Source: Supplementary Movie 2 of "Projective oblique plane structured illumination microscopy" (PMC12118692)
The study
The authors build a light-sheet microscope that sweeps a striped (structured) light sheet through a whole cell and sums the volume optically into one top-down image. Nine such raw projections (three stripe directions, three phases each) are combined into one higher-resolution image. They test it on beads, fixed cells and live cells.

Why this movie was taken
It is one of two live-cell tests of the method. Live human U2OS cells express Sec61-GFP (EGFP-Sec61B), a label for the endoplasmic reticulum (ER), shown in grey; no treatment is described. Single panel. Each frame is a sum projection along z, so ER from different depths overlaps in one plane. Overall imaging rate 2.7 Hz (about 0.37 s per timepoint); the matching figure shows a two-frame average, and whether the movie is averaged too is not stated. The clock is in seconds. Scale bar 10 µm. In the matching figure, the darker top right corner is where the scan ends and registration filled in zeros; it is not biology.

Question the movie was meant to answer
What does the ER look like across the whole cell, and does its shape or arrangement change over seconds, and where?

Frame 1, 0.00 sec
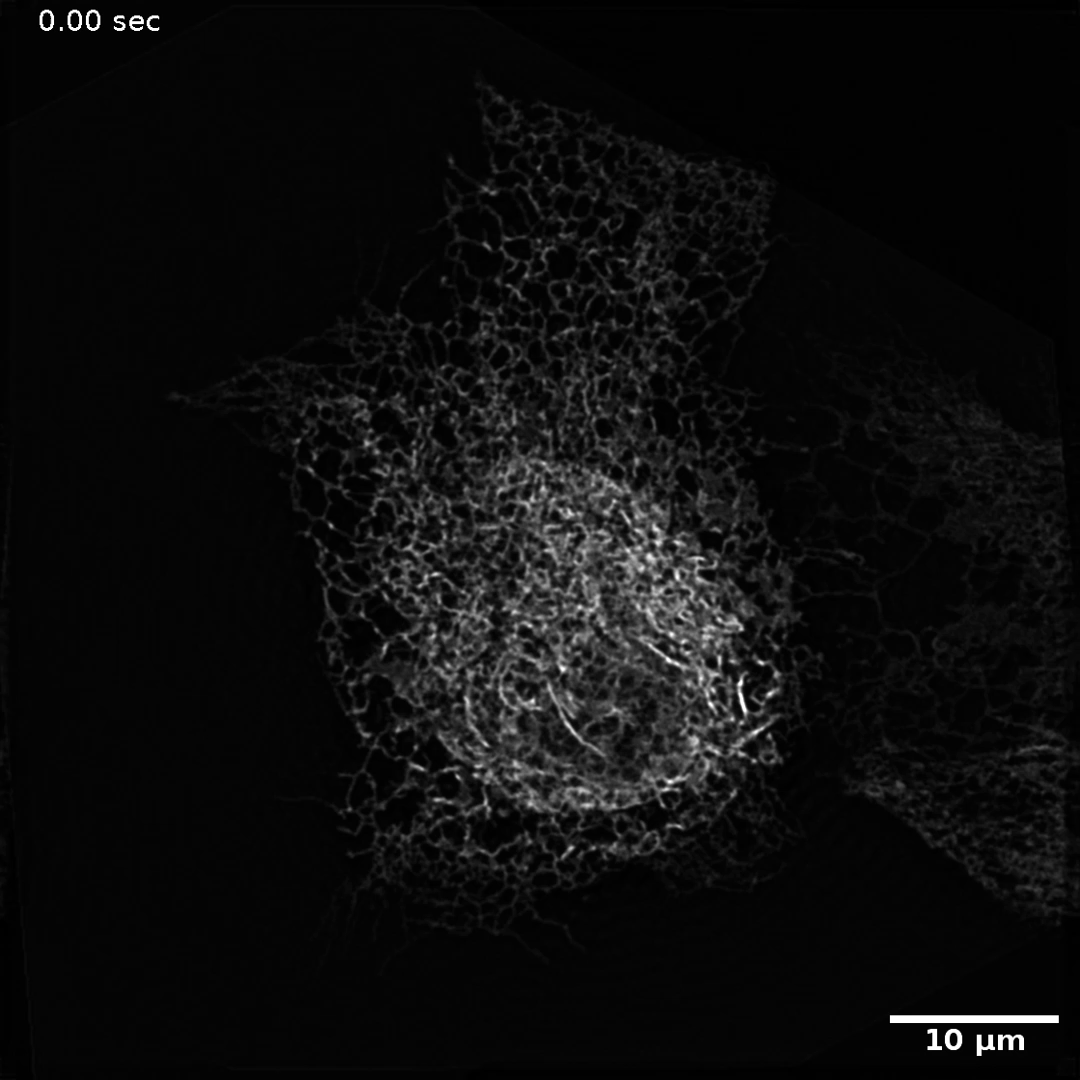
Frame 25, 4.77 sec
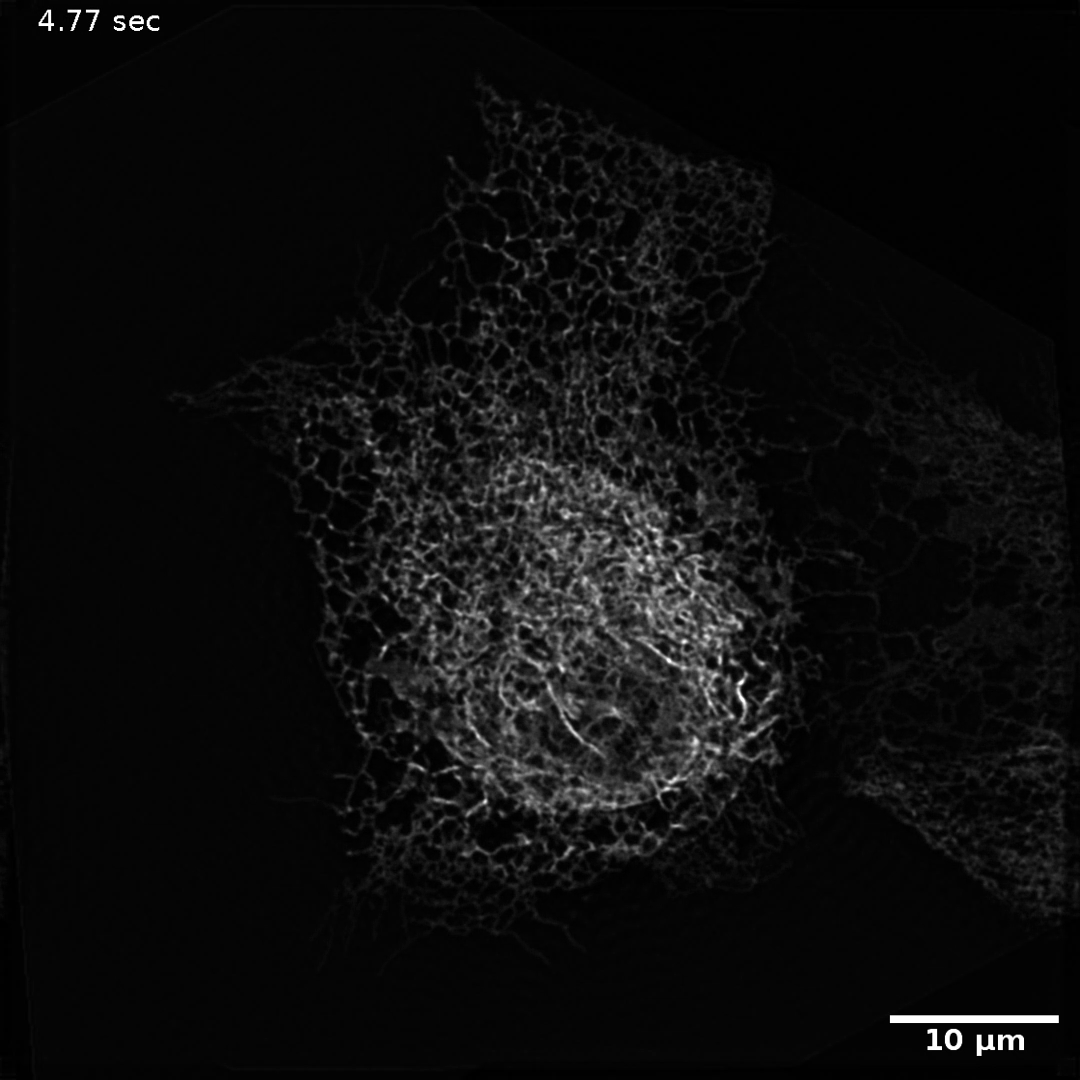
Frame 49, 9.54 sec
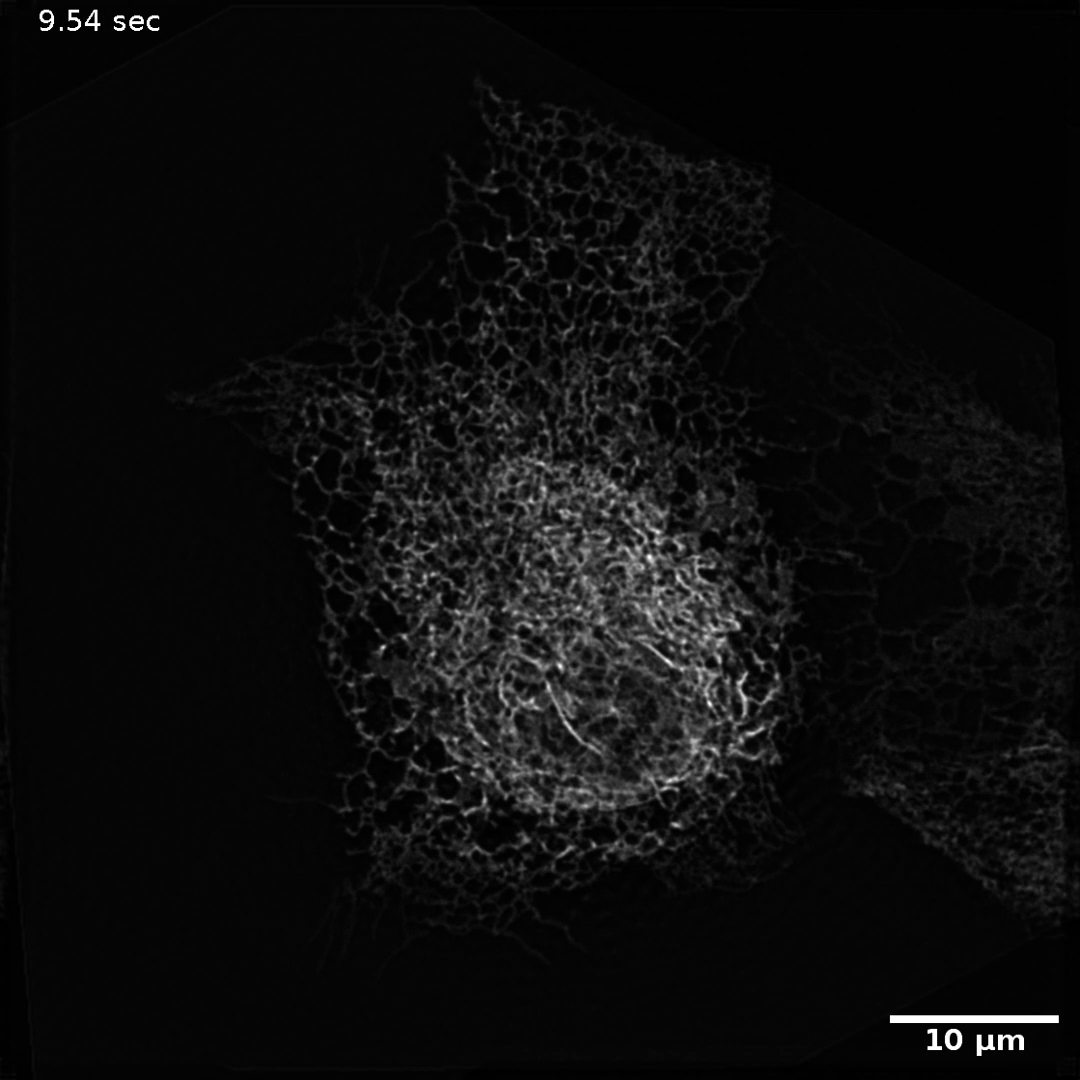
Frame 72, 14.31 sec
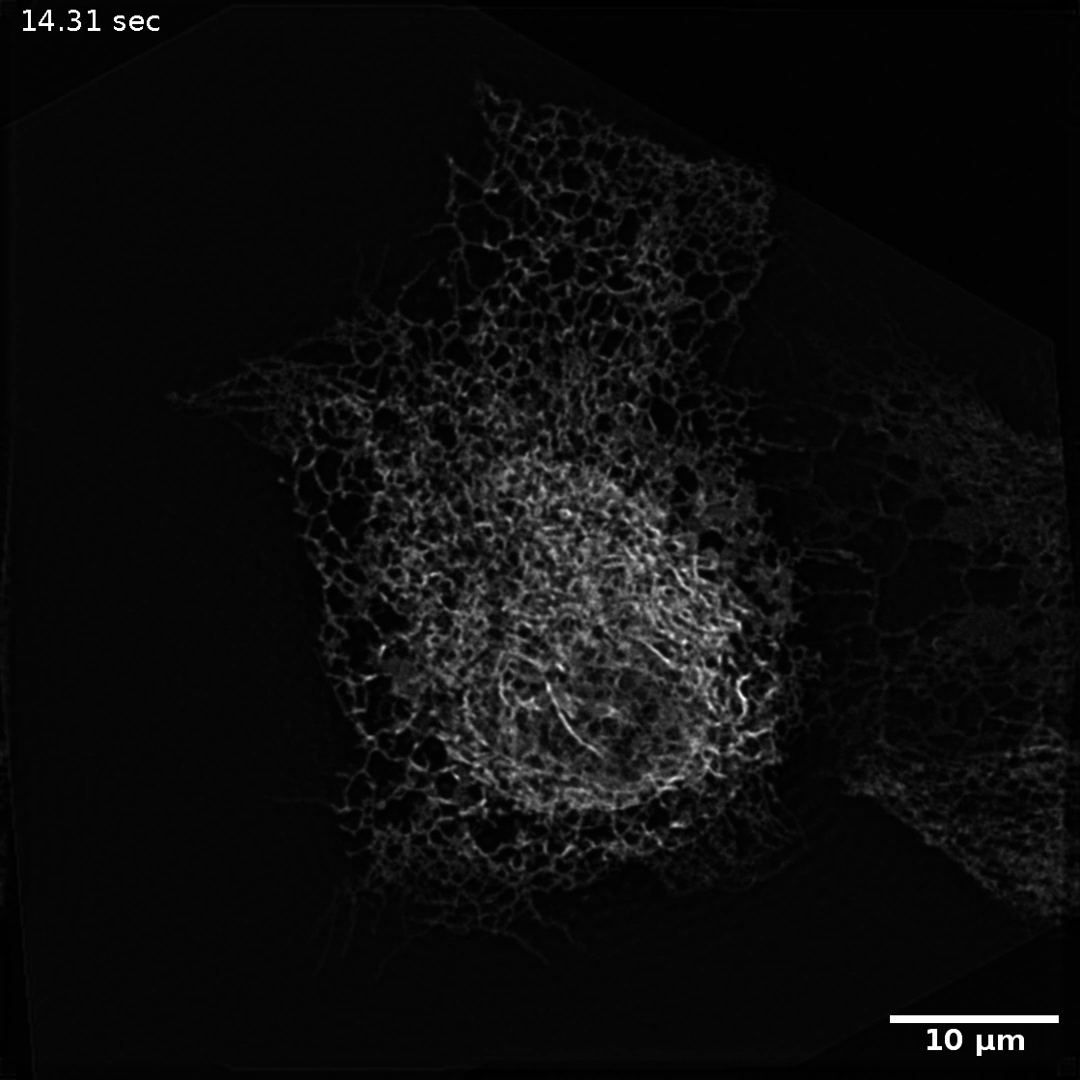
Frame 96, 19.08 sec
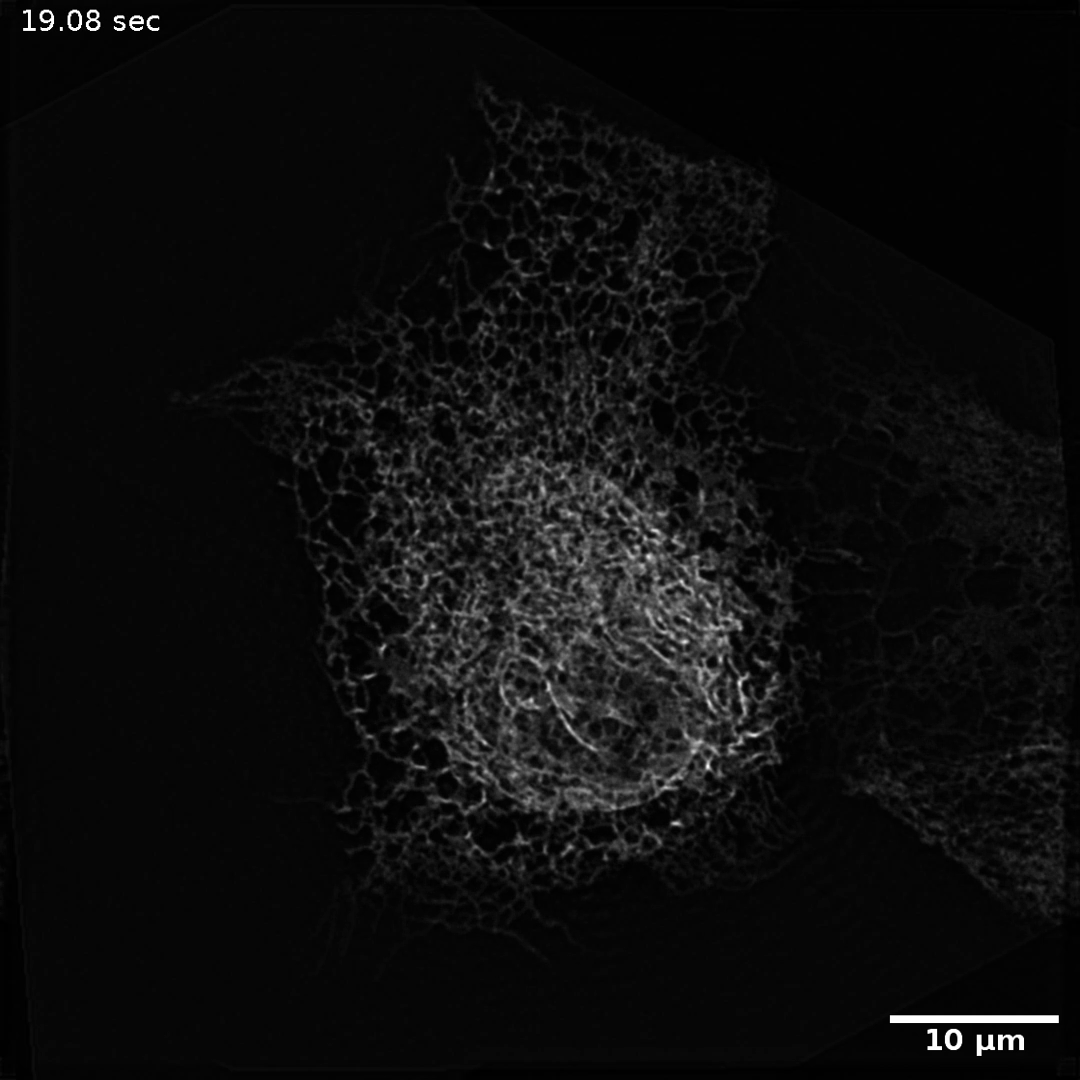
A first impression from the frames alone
One bright ER element repeatedly bends into an S, relaxes, then becomes a hook joined to a side strand. Seen: a nearly straight bright ER rod bends into an S by about 4 s, half relaxes by 8-9 s, bends again by about 14-16 s, is nearly straight by 19 s, and ends as a hook while its lower half fades. Its ends stay roughly in place through the first cycles. Known: ER tubules are usually pulled taut, so a lone tubule under tension should straighten, not buckle. Inference: repeated bending suggests intermittent compression or sideways load on something stiffer or slacker than a tubule, such as a bundle, an edge-on sheet, or ER riding on a buckling microtubule. In the last case ER shape would report compressive force on a hidden filament. A side strand touches the element as it relaxes and parts before it bends again, but two coincidences do not show cause.

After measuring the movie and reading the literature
A bright ER strand wiggles, then opens out
One unusually bright strand of endoplasmic reticulum beside the nucleus really does bend sideways by up to about 0.3 µm, relax, bend again and then dim over 36 seconds, but 7 of 27 other well-traced strands in the same cell change shape as much, and whether anything squeezes it cannot be told from this movie.

The decisive tests for cause (a microtubule channel, 3D, nocodazole) cannot be run on this movie, and the one length test that can be run is inconclusive.

What is seen: one bright ER strand, about 2.5 µm long, on the right flank of the nucleus, in one cell. After removing duplicate frames there are 98 timepoints, and the ridge can be followed through all of them. Its belly moves from about 180 nm off the chord to 311 nm at 4.4 s, back to about 170 nm at 8.1 s, out to 261 nm at 14.3 s, and down to about 100 nm at 21 s. Noise is about 11 nm. Drift is small, neighbours hold still and a longer bright strand stays smooth, so this is not stage jitter.

The first reader's story needs narrowing. The strand is already bowed at the start and always bows the same way. Smaller bends fill the interval between the two large ones, and no period rises above red noise. The side strand's touching is not significantly tied to straightening.

Is it squeezed? Buckling predicts approaching ends at constant length. The apparent ends depend on the brightness cut-off: at one threshold they move apart early; at three higher ones they are closer when the strand is bent, but the bright length shrinks too. Two internal bright blobs do not approach. Window-anchored ends do look buckling-like but are imprecise. So compression is untested, neither shown nor excluded.

Does it need squeezing? Probably not. Seven of 27 strictly traced segments in the same cell change shape at least as much, and 19 of 57 with looser filtering. On the fixed 2.3 µm the excess length, at most 7%, is common for a slack tubule of published flexibility. Against this, the whole element with its hook reaches 17% at 14.7 s, which such a chain exceeds in only 4-12% of shapes, and real tubules are under tension. Earlier live tracking already described curved tubules straightening, sustained curvature in 18%, and driven motion away from the cell edge.

What stands out is brightness: about six times the typical nearby ridge. In a depth-summed projection this suggests a bundle or edge-on sheet (inference). Both halves, not only the lower one, then dim more than the cell does, while the strand widens slightly, as if it loosens or tilts (inference).

The paper shows this strand, unmarked, in Fig. 4D and mentions only rapid rearrangements. Verdict: a real motion of one element, a new example of known ER dynamics, with its cause open.

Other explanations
1. ER riding on a buckling microtubule, or end-on compression (about 15%). For: S shape; the bright chord shortens with bending at 0.6-0.8 thresholds (r -0.41 to -0.54) and with window anchors; the full element's excess length is in the upper tail for a free chain; excess Sec61β can bundle ER with microtubules. Against: at those thresholds bright contour shortens as well, internal blobs do not approach, and a large N-terminal RFP tag abolished bundling, with EGFP similarly large (the extension to EGFP is inference). Untested: no microtubule channel.
2. Tilt or rotation of an edge-on sheet, or overlap of tubules at different depths (about 18%). For: sum projection (Fig. 1); high, falling brightness; strands emerging after about 16 s. Against: the ridge is continuous from frame to frame. Tilt cannot be excluded.
3. Imaging artefact: drift, SIM motion jitter, replay (about 5%). For: the authors report jitter in the mitochondria data. Against: smooth change over about 10 timepoints, 11 nm noise, steady neighbours; the replay lies outside frames 1-178.
4. Side strand relaxing the bend (below 5%, may co-occur). First-half anticorrelation is not significant and is not seen in the second half.
5. Rigid multilamellar ER rods (below 5%). They are straight and typically 0.6 µm wide; this element bends and is about 0.3 µm wide at most.

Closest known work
Nearest: PMC8355327 (opened, passages read), contour tracking of ER tubules in live Vero/MRC5 cells. Same: transient and sustained curvature, a tubule going from slightly curved to straight, driven distortions, activity commoner centrally. Differs: resolved single tubules, other cell types. Left as new: only one very bright U2OS element bending twice to the same side, then dimming and becoming a hook.
PMC5705721 (opened, passages): persistence length 3.03-4.71 µm, tension, minority motor-driven motion. Differs: single tubules, MRC5.
PMC6019657 (opened, passages): excess Sec61β bundles ER with microtubules unless RFP-tagged. Differs: no repeated bending noted in the passages read.
PMC13081923 (opened, passages): cooling-induced rigid ER rods, including U-2 OS. Differs: straight, rigid, wider.
PMC6314542 (opened, passages): STED of rapidly moving ER tubules and nanoholes. Single-element bending not found in the passages read.
PMC3187798 (not opened, abstract opening only): higher-mode microtubule buckling in vivo. No ER.

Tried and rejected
My earlier claim that the ends do not approach during bending is withdrawn: it held at one threshold and reversed at others. Window-anchored ends: pixel jumps. Period search: none beyond AR(1). Contact-bend correlation: naive p = 0.0002 did not survive phase randomisation. MSD exponent as a thermal/active test: unstable. First control set (60 segments, 10 better traced): tracker could hop in dense ER; replaced by contrast- and step-filtered sets (27 and 57 of 110 tried), where a few residual hops may still inflate the count. Saturation: the window reaches 255 in many early frames.

